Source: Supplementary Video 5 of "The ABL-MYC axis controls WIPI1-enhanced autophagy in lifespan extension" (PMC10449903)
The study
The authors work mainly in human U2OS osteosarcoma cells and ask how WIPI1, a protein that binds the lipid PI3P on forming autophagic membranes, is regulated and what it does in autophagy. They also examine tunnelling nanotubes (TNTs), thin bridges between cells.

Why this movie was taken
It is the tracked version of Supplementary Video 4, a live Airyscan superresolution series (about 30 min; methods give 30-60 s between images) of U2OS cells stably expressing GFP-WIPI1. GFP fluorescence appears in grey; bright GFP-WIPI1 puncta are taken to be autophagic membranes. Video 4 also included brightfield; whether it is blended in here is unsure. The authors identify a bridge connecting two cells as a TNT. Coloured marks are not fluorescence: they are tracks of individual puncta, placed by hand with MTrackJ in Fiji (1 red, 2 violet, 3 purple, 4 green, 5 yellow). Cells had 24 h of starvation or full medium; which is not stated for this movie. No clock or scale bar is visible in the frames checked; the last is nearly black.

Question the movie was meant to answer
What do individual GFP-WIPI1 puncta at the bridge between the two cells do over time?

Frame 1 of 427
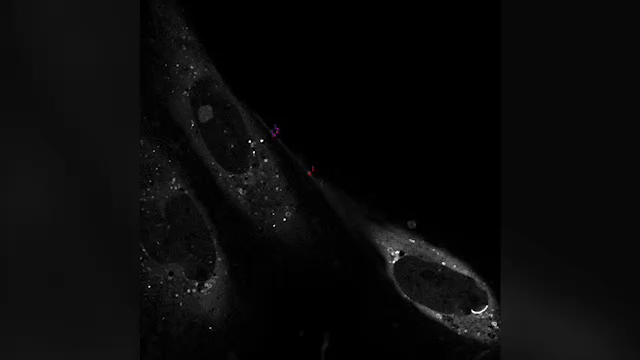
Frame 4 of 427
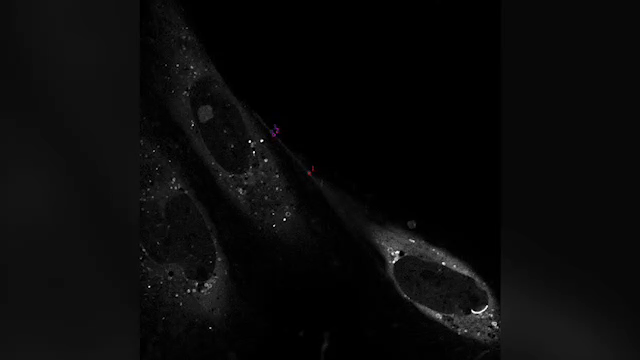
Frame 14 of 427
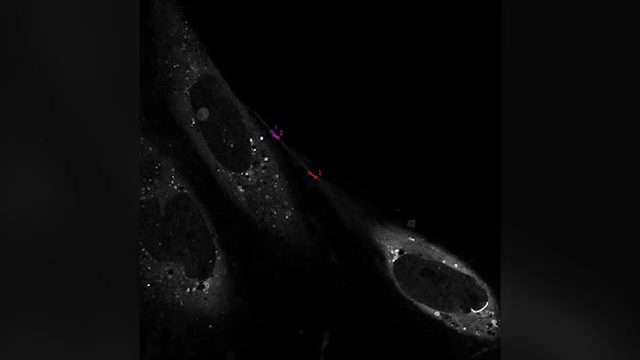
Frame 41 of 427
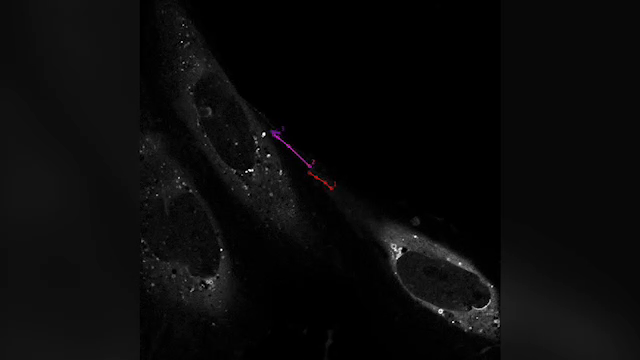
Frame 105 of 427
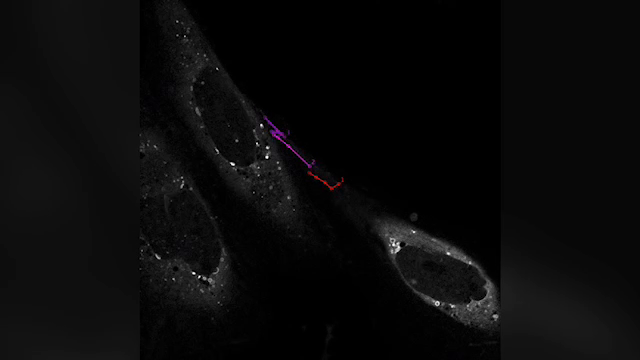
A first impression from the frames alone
Several puncta stop, jiggle or vanish at the same mid-bridge zone. Seen: punctum 1 starts here. Punctum 2's track ends beside that start by frame 41. Punctum 3's long run lands just past it by frame 212. Punctum 4 runs to the same zone by about frames 301-326 and then only jiggles. The end of track 3 also lies where track 1 restarted at frame 105, so a second shared position is possible a few micrometres further in. Inference: four puncta sharing a few micrometres looks more like a place than a coincidence. It could be a join between two cells' processes, a closed or narrowed end, a change of filament polarity, or a docking site. If it is a junction, the jointly spanned route would be two abutting legs rather than one open tube. Alternatives are a process leaving the focal plane there and bias in hand linking.

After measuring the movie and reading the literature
Shared stop on cell bridge: not supported
Four hand-drawn tracks of autophagy-related spots meet at one place on a bridge between two cells, but in the paper's sharper version of this one movie two of the four spots move on from it within a minute, one slows there and one cannot be followed, so a shared stopping point is not supported.

A bridge joins two U2OS cells, and spots of GFP-WIPI1, thought to mark autophagic membranes, move along it. The first reader saw four hand-drawn tracks start, land, end or jiggle within a few micrometres and suggested a physical place such as a junction.

The tests that would decide between a junction and an open bridge (two membrane colours, z-stacks, electron microscopy) cannot be run here, and the drift correction failed. What follows concerns one bridge.

The coincidence in the drawing is real: the four nodes lie 1.8-3.9 um apart. But the movie is 32 images, 54 s apart, and the nodes are of different kinds; track 1 'starts' there because filming starts. Sliding the tracks randomly, with any node allowed, gives meetings as tight in 55% of trials.

Video 4 is the same recording with finer pixels, a clock, a scale bar and no overlay. In it 2 of 4 puncta (1 and 3) move on within one image, at about 3 um/min; 1 of 4 (punctum 4) slows; and punctum 2 cannot be followed. Only three are seen arriving, so an observed passage is 1 of 3. Counting all spots, the zone has no excess over its neighbours; strong spots are most frequent deeper in the fan.

Hand tracking is also incomplete. In track 1's five-image gap a compact spot is visible on a lower fibre, yet track 1 resumes about 60 px away. A change of identity is likely but inferred: the spot could also descend from a fainter neighbour. In track 3's gap a spot continues forward to image 19; later positions may belong to a spot already there.

What is seen structurally is a thin filament opening into the tapered cell's wide, fibrous process. Both tracks that can be followed after a fast step are slower near this mouth (2 of 2), so a true slowing is possible. Its cause is untested. Nothing shows a barrier, and nothing proves an open tube.

The paper says only that puncta were tracked through the TNTs. Fig. 6g shows the tracks without speeds or stops, and its 0-4 min labels do not fit the 29 min clock. The nearest paper opened reports mitochondria that move unevenly and gather before entering a cell; closed or N-cadherin-linked nanotubes and autophagosome transfer are also known.

Conclusion: the clustering exists as drawn; a shared stop site is not supported, and manual tracking at a bridge mouth is the likeliest reason for it.

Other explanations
(a) Real slowing, without a block, at the filament-fan boundary (about 25%). For: 2 of 2 followable tracks slow, track 2's fast step (9.9 um/min) ends there too. Against: one fast step per track, joining spots 54-109 s apart; steps are also slow near the upper cell (track 2, 4.0 um/min); punctum 4 slows already at x about 541, before the fan. (b) Membrane junction or closed end (about 8%). For: apex of the fan lies near; neither cell's membrane is marked. Against: puncta 1 and 3 move on beyond it; passage seen for only 1 of 3 arrivals, so this weakens a barrier but does not prove continuity. The decisive test (two membrane colours or EM) cannot be run here. (c) Docking site or filament-polarity switch (about 4%): no cytoskeletal label; no reversal common to all puncta. (d) Focus loss (about 3% as sole cause; may contribute): no z-stack; punctum 2 becomes diffuse, but another spot stays sharp in the same images.

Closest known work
Nearest opened: PMC4572865 (by keyword): mitochondria in PC12 nanotubes move unevenly and 'met together before entering' the recipient cell; same idea of gathering, different cargo and place. PMC5400557 (by keyword): LC3/LAMP1 and p62 vesicles move one way through nanotubes, far slower (about 4-9 nm/s for lysosome/autophagosome movement); no shared stop in passages read. PMC6341166 (by keyword): nanotubes are bundles linked by N-cadherin, open or sometimes closed at contact; structure only. PMC5709493 (by keyword): Cx43 at nanotube tips with small-dye coupling; not vesicle arrest. PMC10449903 (source, opened): same tracks. Left as new: only a possible slowing of WIPI1 puncta at a bridge's mouth, on 2 of 2 followable tracks in one recording; not established.

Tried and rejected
G minus R as GFP: usable but chroma-compressed, so images were averaged and the green channel added. Fixed-ridge kymograph: too blurred to link alone. Drift from whole frames (locked to a static pattern) and from substrate fibres (correlation 0.22-0.46 from image 13): unreliable. Automatic node colours mix violet and purple, so nodes were read by eye. P=0.0014 rejected as post hoc. RESULTS AGAINST MY READING: (1) a fainter spot at (642-646,648-651) in images 2-3 could be the source of the image 5-9 chain instead of punctum 1. (2) A spot at (651,603), (660,609), (665,610) in images 16-18, before punctum 3 gets there, could be the one seen at x 658-668 in images 20-24, so punctum 3 is safely followed only to image 19. (3) The chain-1 spot is also visible in the brightfield channel (about +5), so part of its contrast is not GFP. (4) Punctum 4 slows. (5) The 2 of 2 slowing.

